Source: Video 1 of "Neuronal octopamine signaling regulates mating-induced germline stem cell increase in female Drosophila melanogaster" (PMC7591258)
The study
The authors study how mating information reaches germline stem cells in the ovary of adult female Drosophila melanogaster, and test what the neurotransmitter octopamine, its receptors and calcium signalling do in the somatic cells of the germarium, the anterior-most region of each ovariole.

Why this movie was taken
It is the condition without octopamine, paired with a second video in which octopamine is given. Ovaries from virgin females were dissected and cultured ex vivo in Schneider's Drosophila medium. Tj-GAL4 drives the calcium sensor GCaMP6s (presumably the green channel, brighter when calcium rises) and the membrane marker mCD8::RFP (presumably red) in ovarian somatic cells. Single panel, confocal, 40x water-immersion objective. The methods give one image every 4 s; the printed clock runs from 22 to 278 sec. No scale bar is shown, no structure is labelled, and the time of any control medium addition is not marked.

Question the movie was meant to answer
Does the GCaMP6s signal in the cultured germarium change over time when no octopamine is given, and if so, where and when?

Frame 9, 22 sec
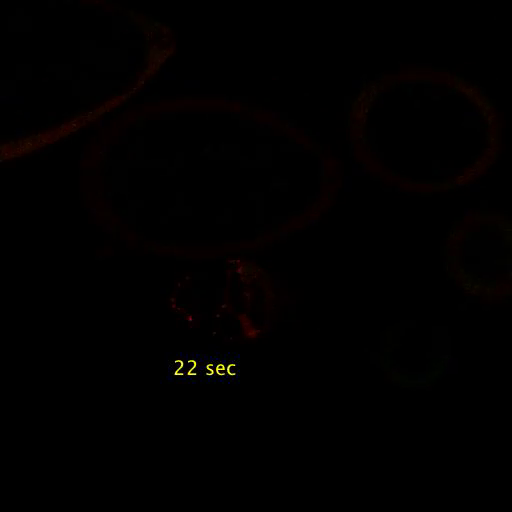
The somatic cells of this virgin ovary have mostly low cytosolic calcium at this moment, with GCaMP6s barely above background, but the follicle cells have not been silent in culture. In the preceding 20 s, single cells or small groups brightened in the round chamber (0 to about 8 sec), in the lowest chamber (about 4 to 6 sec) and on the upper wall of the chamber at the field's edge (12 to 18 sec). All the tissue then shifted in broadly the same direction by 22 sec, more like a disturbance of the whole sample than one ovariole contracting. The large rings are follicular epithelia, single somatic layers enclosing germline cysts; their interiors are dark because Tj-GAL4 is active in somatic cells, not in nurse cells or oocytes. The small compartment below the central egg chamber is probably the germarium. Its mCD8::RFP lies in puncta along one edge and in bands crossing the interior, as expected of thin escort-cell processes and early follicle cells wrapping germline cysts, with some puncta possibly endocytosed marker.

In a germarium, stem cells sit at the anterior tip against cap cells and escort cells, whose signals, including BMP ligands, help maintain them. The octopamine receptor Oamb uses calcium as a second messenger, but which germarial somatic cells carry it was still unclear in later work [PMC8689587]. Here no octopamine is given, so the movie tests whether dissection, culture or intrinsic activity alone moves calcium. A dim sensor cannot by itself separate low calcium from low expression.

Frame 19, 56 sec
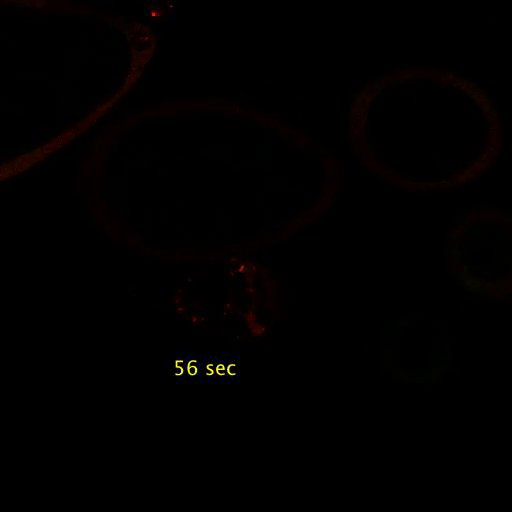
The germarium's somatic cells remain calcium-quiet through these 34 seconds, while the follicle cells make one weak local rise. GCaMP6s stays at its low level among the escort and early follicle cells, with no flash or spreading wave, so culture alone has not triggered a detectable rise there so far. In the chamber at the field's edge, GCaMP6s along the upper wall climbs to about twice its resting level from 32 sec, stays up for some 15 s and is gone by 48 to 56 sec. It does not spread around the ring, whose outline hardly changes, so a small group of cells with raised calcium is likelier than a new section through the chamber.

The largest egg chamber meanwhile slides gradually, mostly in one direction, past neighbours that hardly move, while its follicular epithelium stays continuous. Ovarian muscle sheaths can contract rhythmically, but this slow shift without a return looks more like settling or relaxation of the dissected tissue. A small group of mCD8::RFP puncta emerges at that chamber's pole, perhaps in polar or stalk cells, and brighter puncta appear just beyond it by 56 sec, probably cells entering the focal plane. In the germarium, the membrane bands and puncta rearrange only slightly, probably for the same reason, rather than escort cells remodelling.

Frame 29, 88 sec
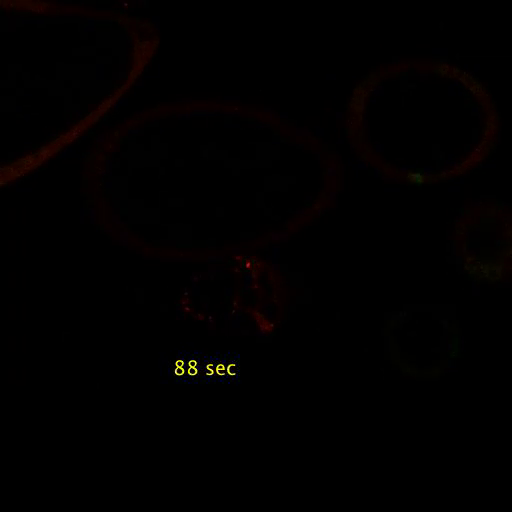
Individual follicle cells, or small groups of them, now fire brief calcium transients without octopamine, while the germarium stays quiet. In the round chamber to the right of the central one, GCaMP6s brightens in one stretch of epithelium at 72 sec and fades by 78 sec. A separate, stronger patch lights on the opposite side at 86 and 88 sec. In the lowest chamber a small patch is visible at 78 and 82 sec, then fades, and a weaker one follows across the ring from 86 sec. mCD8::RFP shows no matching flashes, so calcium rises explain these patches better than focus shifts. The edge chamber is less certain: GCaMP6s along its lower side doubles from about 76 sec, but its ring shrinks at the same time, so a section nearer the chamber's end may simply show brighter cells.

Release from the ER through IP3 receptors is a likely source. In other work, follicle-cell calcium waves began in one or two cells, spread through Innexin 2 junctions and stopped when phospholipase C was inhibited [PMC5256874]; the pulses here do not visibly spread. They prove the sensor works in these follicle cells, but not that it is equally expressed in the germarium.

The ovarioles shift slightly by 72 sec, the round, edge and lowest chambers moving upward, as the burst begins. The largest chamber's slide has stopped, and its polar puncta have left focus.

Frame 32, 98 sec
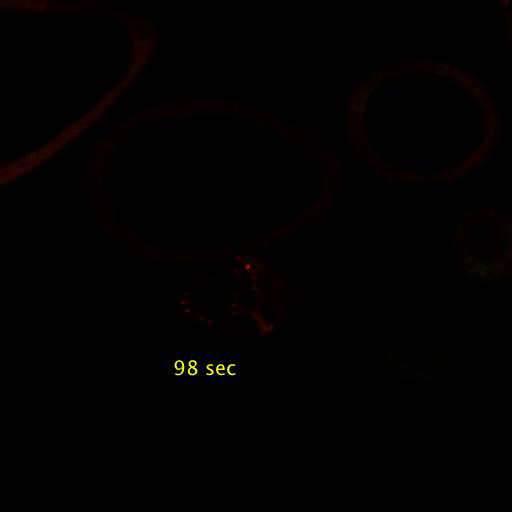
The single follicle cell, or small group, that fired in the round chamber at 86 to 88 sec has already returned to baseline by 92 sec, and its neighbours do not light up afterwards. Its calcium pulse was therefore brief and stayed local, with no sign of a wave through the epithelium. Rapid clearance, probably by SERCA pumps into the ER and by export across the plasma membrane, would produce such a fall. At about one image every 3 s by the printed clock, still shorter pulses could be missed.

The chamber at the field's edge behaves differently: GCaMP6s stays raised along its lower side through 98 sec. Its ring also stays smaller than before, so the focal plane is probably cutting nearer the chamber's end, through cells that hold more sensor or are sliced obliquely. Longer or repeated calcium release in several cells remains possible, but the movie cannot separate the two.

The germarium's escort and early follicle cells show no detectable rise, and their mCD8::RFP pattern is nearly unchanged. Spontaneous activity in egg-chamber follicle cells is thus not accompanied by a visible germarial response without octopamine.

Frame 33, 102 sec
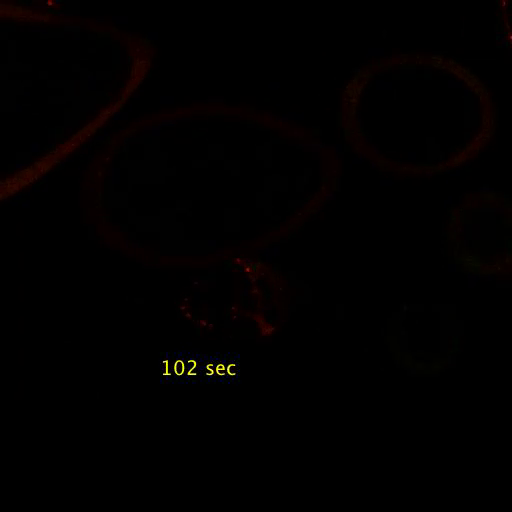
The ovarioles now shift abruptly against one another, probably because the ovary's muscle sheaths contracted or relaxed. Within 4 s the largest chamber moves down along the central chamber, while the round chamber and the one at the field's edge move up; the central chamber and germarium barely shift. Stage drift would carry everything the same way. Isolated ovaries and ovarioles do contract spontaneously [PMC1526757], so settling alone, suggested earlier for the slow slide, does not explain this faster movement well, though passive recoil remains possible and no muscle is labelled here. The epithelia stay continuous, and mCD8::RFP puncta appearing beside the largest chamber and at the far edge probably moved into focus.

In the edge chamber, GCaMP6s along the bright lower side falls by nearly half in this one step, just as its ring widens. The section has therefore probably moved back toward the chamber's middle, and the dimming need not mean that calcium fell. The germarium's somatic cells still show no clear calcium rise, so this mechanical disturbance did not visibly trigger one.

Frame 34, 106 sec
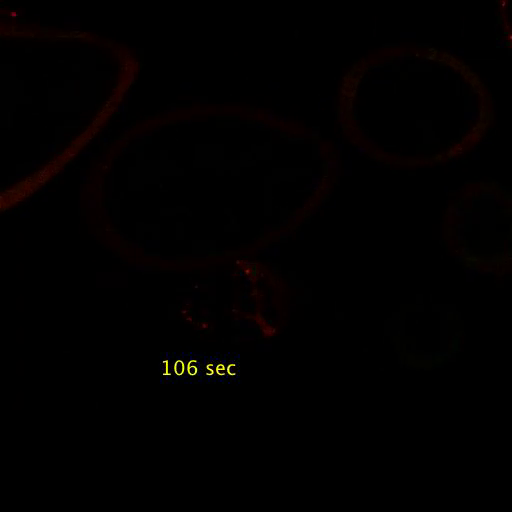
The ovarioles keep sliding past one another in the same directions, so the disturbance that began at 102 sec is a pull lasting several seconds rather than a single twitch. The largest chamber travels further down and away along the central chamber, the round and edge chambers continue upward, and the puncta at the far edge stay almost still. Such independent movement fits muscle sheaths pulling on separate ovarioles, though slow passive relaxation is still possible. No return stroke is visible yet. The largest chamber's follicular epithelium is displaced without obvious deformation.

Follicle cells show no new distinct calcium flash. The round chamber has faint GCaMP6s in two stretches of its epithelium, but both were already detectable before the pull, where mCD8::RFP is also strong, and the edge chamber stays dim. In the germarium, mCD8::RFP puncta shift slightly and some fade, probably by moving out of focus. The faint sensor signal beside them stays within the range it had before the pull, so the movement has not detectably raised calcium there.

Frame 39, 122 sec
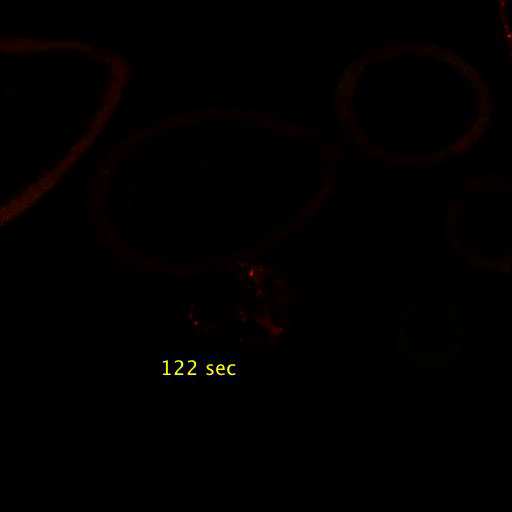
The pull on the ovarioles dies down with only a slight rebound. The largest chamber makes one more quick step by 108 sec, steps back a little at 116 sec, and by 122 sec has crept forward again, so most of its displacement remains. In isolated preparations ovarian muscle contracts several times a minute [PMC1526757], and a beat of that kind would probably have recoiled by now, so a sustained change in muscle tone, or passive settling after a brief contraction, fits better.

The follicle cells are quiet: no new flash appears, and the two faint GCaMP6s stretches in the round chamber keep about the same level. They lie where mCD8::RFP is also strong, so they probably show standing expression rather than a calcium event. The earlier flashes, between 72 and 88 sec, were therefore episodic, and the mechanical disturbance did not start another.

The germarium shifts slightly. Some mCD8::RFP puncta fade while others brighten and its inner band blurs, most likely because escort-cell membranes cross the focal plane. The faint sensor signal beside its uppermost puncta is unchanged, so the somatic cells still show no calcium rise.

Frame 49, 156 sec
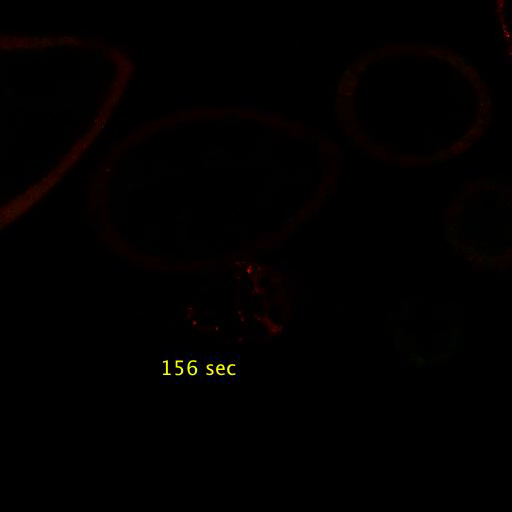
The displaced tissue now partly recoils. By 132 sec the largest chamber's tip and upper wall have stepped back up, recovering a small part of the earlier pull, and they then stay nearly still; the central chamber and germarium follow by a much smaller amount, while the edge chamber hardly moves. Relaxing sheath muscle or elastic connections between ovarioles could produce it. The largest chamber's lower wall hardly follows and its tip looks sharper, so the chamber may also have bent or tilted through the focal plane.

Follicle-cell calcium activity resumes weakly. A small GCaMP6s patch on the edge chamber's inner wall lights for about one image at 128 sec. Another, in the lowest chamber, peaks at 138 sec and has largely faded by 146 sec, leaving a faint trace, without spreading around the epithelium. mCD8::RFP shows no matching flash and that chamber holds nearly still, so a local calcium pulse is likely.

The germarium's mCD8::RFP puncta rearrange slightly, probably through focus, and its somatic cells still show no detectable calcium rise.

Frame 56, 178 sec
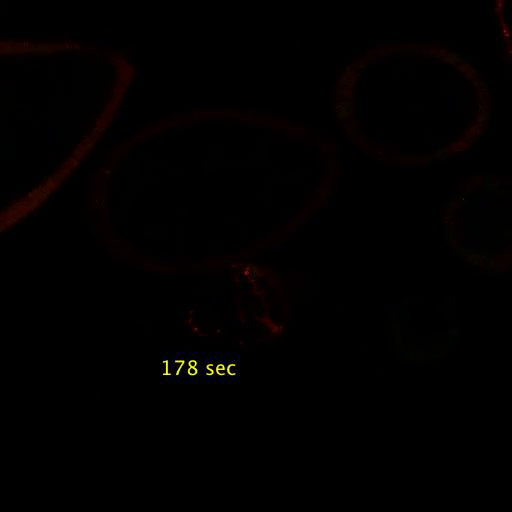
A few somatic cells in the germarium now probably raise their calcium without octopamine. GCaMP6s beside the uppermost mCD8::RFP puncta begins to climb at about 164 to 168 sec and reaches roughly twice its resting level by 176 to 178 sec. The membrane marker at the same spot stays level and the neighbouring puncta move hardly at all, which favours calcium over a structure drifting into focus, although a second punctum also becomes clearer beside the first, so a small focus change contributes some doubt. The patch is small, probably one or a few escort or early follicle cells, and the rest of the germarium stays at its low level.

Calcium activity in the follicle cells also continues as weak, local rises. In the edge chamber, GCaMP6s brightens faintly along the upper epithelium at 168 sec and dims within about 8 s. In the round chamber, a small patch on the side facing the central chamber strengthens around 172 sec and is still faintly present at 178 sec, without spreading around the epithelium. Isolated store release with poor cell-to-cell spread remains the likely cause, though these signals are weaker than the brightest earlier flashes.

The largest chamber creeps slowly downward again, so its partial recoil did not restore a stable position.

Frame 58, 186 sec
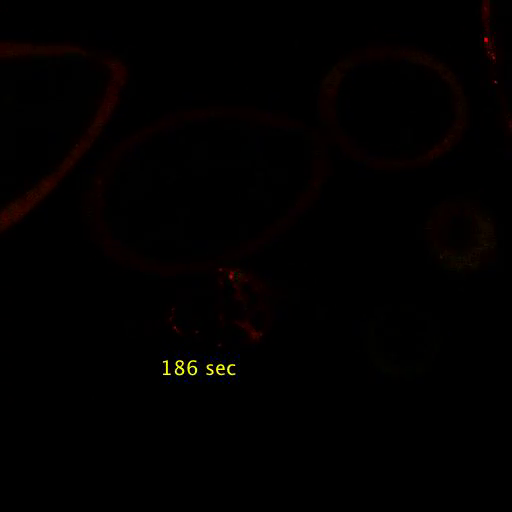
The germarium's local GCaMP6s signal strengthens a little further and is at about 2.4 times its resting level by 186 sec. It travels with its neighbouring mCD8::RFP puncta, whose own brightness does not rise with it, and it was already climbing before the tissue moved. A sustained calcium rise in a few somatic cells is therefore the likelier reading, and the movement did not start it, though a change of focus could add to it. It does not spread through the escort and early follicle cells.

The ovary is pulled again. Most of the tissue shifts toward the largest chamber, but unevenly and in sequence: the germarium moves most by 182 sec, while the round chamber and the near end of the central chamber move more by 186 sec, and the central chamber's far end stays put. Sheath contraction could do this; simple stage drift cannot explain everything, though whole-sample movement may contribute.

The round chamber's local calcium patch has faded. In the edge chamber, GCaMP6s is brighter along the outer and lower epithelium, but its ring has also become much smaller and its mCD8::RFP brighter. The same pairing of small ring and bright lower side was seen before 102 sec, so a section nearer the chamber's end explains it better than a renewed calcium rise.

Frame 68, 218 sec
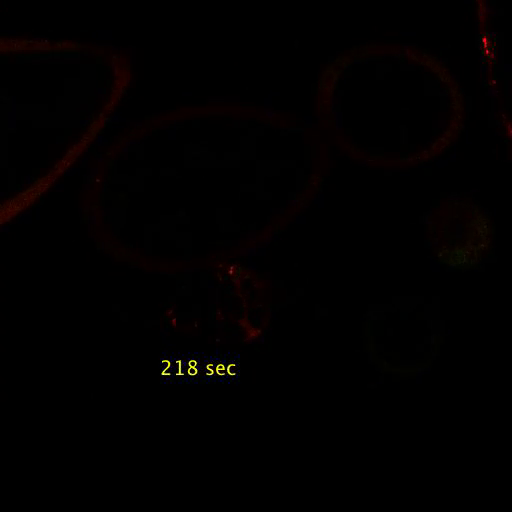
The germarium's local calcium signal subsides slowly. GCaMP6s beside the uppermost puncta stays near its peak until about 200 sec, then declines to its resting level by about 218 sec, so this episode lasted around 50 s, far longer than the follicle-cell flashes. mCD8::RFP there does not fall in step and the puncta stay visible. A slow calcium rise and recovery in a few somatic cells fits well, though a gradual focus change cannot be excluded. Escort and early follicle cells elsewhere show no response.

In the edge chamber, GCaMP6s stays bright for the whole interval, and by 218 sec it is strongest along the lower epithelium. The ring stays small throughout, so an oblique section near the chamber's end, with uneven sensor expression, probably accounts for much of it; prolonged or repeated calcium release is possible but not shown.

The ovarioles move only a little, mostly in a shared direction, so any sheath pulling has eased and slow sample drift could explain much of this. A punctum in the central chamber's epithelium, already visible in earlier intervals, stays small, more like marker in focus than a calcium flash.

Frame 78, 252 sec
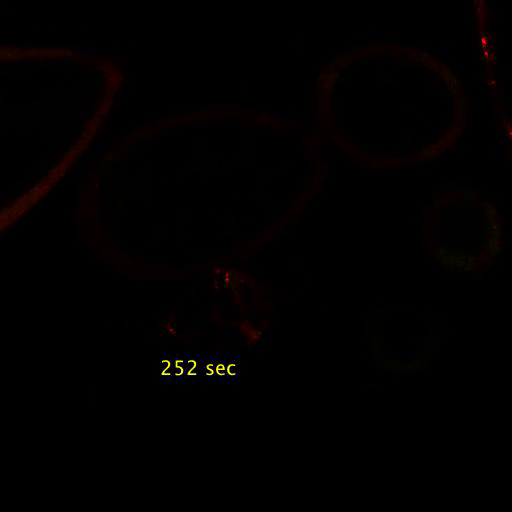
The edge chamber's GCaMP6s falls as its section moves back toward the middle. The small disc reopens into a wider ring with a dark germline interior, and the lower and outer band thins and dims together with it, though at 252 sec it is still brighter than neighbouring chambers. This fits a bright signal produced mainly by an oblique cut near the chamber's end; a modest lasting calcium elevation cannot be excluded. In the round chamber, faint GCaMP6s remains in two stretches of epithelium where mCD8::RFP is also strong, with no flash, so it probably reflects standing expression.

The largest chamber holds nearly still until 236 sec, then shifts down and away within about 6 s, and the germarium and central chamber follow with smaller downward shifts. A weak sheath contraction is possible, though sample drift could contribute. The central chamber's punctum fades without a flash, as expected of marker leaving focus.

The germarium's mCD8::RFP puncta rearrange as it moves, but GCaMP6s beside them stays at its resting level, so its escort and early follicle cells show no clear calcium rise in this interval.

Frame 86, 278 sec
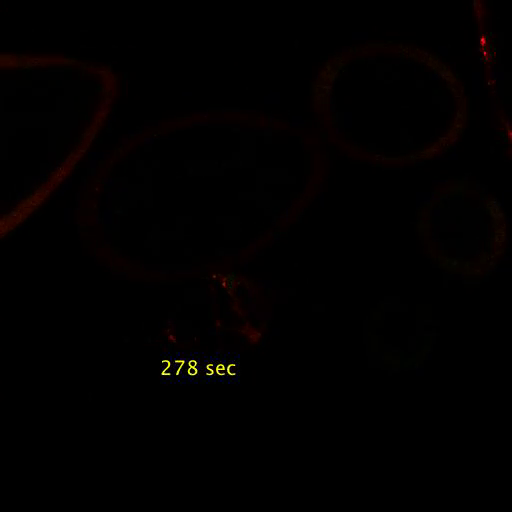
The same few somatic cells in the germarium probably raise their calcium a second time. GCaMP6s beside the uppermost mCD8::RFP puncta is at rest at 258 sec, nearly doubles by 262 sec, reaches about 2.5 times its resting level by 272 sec and is still that high at 278 sec. It lies in the same place relative to the puncta as the earlier episode, and mCD8::RFP there stays level, so a repeated local rise fits better than a bright structure returning to focus; the germarium has drifted slightly, so focus could contribute. Escort and early follicle cells elsewhere show no wider response.

In the edge chamber, the GCaMP6s band dims as the ring widens, leaving mainly a weak outer patch, as expected if an oblique cut had inflated it. One of the round chamber's two faint stretches brightens slightly at 268 sec, without spreading.

The largest chamber's tip pulls back and rounds between 262 and 266 sec, then largely re-extends by 278 sec while its upper wall stays lower. This resembles a sheath contraction and relaxation, though tilt through focus could contribute. Without octopamine, follicle cells thus show sporadic local calcium activity, and the germarium shows a small local rise but no tissue-wide one.

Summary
In each germarium, escort and early follicle cells surround the germline; further along the ovariole, follicle cells form a closed epithelium around each cyst. Tj-GAL4 reports calcium only in these somatic cells. Without octopamine, follicle cells in three chambers already fired locally at 0 to 18 sec, and one wall of the edge chamber rose again at 32 to 46 sec. From 72 to 88 sec, single patches in the round and lowest chambers flashed and faded within about 4 to 8 s without spreading; weaker ones followed near 128, 138, 168 and 172 sec. The edge chamber's lower side looked bright for longer (before 20, 76 to 98 and 186 to 252 sec), but each time its ring was cut small, so the section explains much of this. Store release probably explains the brief pulses. The ovarioles slid past one another from 102 to 108 sec and partly recoiled by 132 sec, perhaps through sheath contraction, with later shifts. In the germarium, one small spot beside the uppermost puncta rose to about 2.4 times its resting level from about 166 to 215 sec, and again from 262 sec to the end.

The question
Yes, but only locally. Most of the germarium's escort and early follicle cells show no detectable calcium rise at any time (compare 22, 122 and 258 sec). The exception is the small spot, which rises twice while mCD8::RFP there stays level; the first rise begins before the tissue moves. Weak calcium activity in a few somatic cells is the likelier explanation, with a focus change not excluded. In the paired octopamine movie, the same sensor and driver show a far larger rise: from about 96 sec a whole band of cells crossing the germarium brightens several-fold and stays bright to the end. So the sensor can report a germarial response, at least in that preparation, and nothing of that kind happens here. Tissue movement, dim signal and a single germarium limit the conclusion.

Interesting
1. Follicle cells fire brief, isolated calcium pulses (0 to 8, 72, 78 and 86 to 88 sec). In other work, follicle-cell waves spread between neighbours through Innexin 2 and needed phospholipase C [PMC5256874]; here they stay local. I am fairly sure of the pulses, less of the mechanism. Knockdown of the IP3 receptor or innexins, imaged faster, would test it.

2. The germarial spot rises twice at the same place, the first time for about 50 s, far longer than a follicle-cell flash, perhaps marking a few intermittently active somatic cells. My confidence is moderate that it is calcium, low about which cells. Volumetric imaging, normalised to a cytosolic reference protein and combined with escort- or follicle-cell drivers, would settle both.

3. The ovarioles move independently (102 to 108 sec), and neither a flash nor a germarial rise follows, so pulling of this size may not trigger calcium. Uneven movement is clear; muscle as its cause is only probable, although isolated ovaries do contract spontaneously [PMC1526757]. Imaging muscle calcium alongside somatic GCaMP6s, removing the sheath, and stretching ovarioles by known amounts would test both ideas.

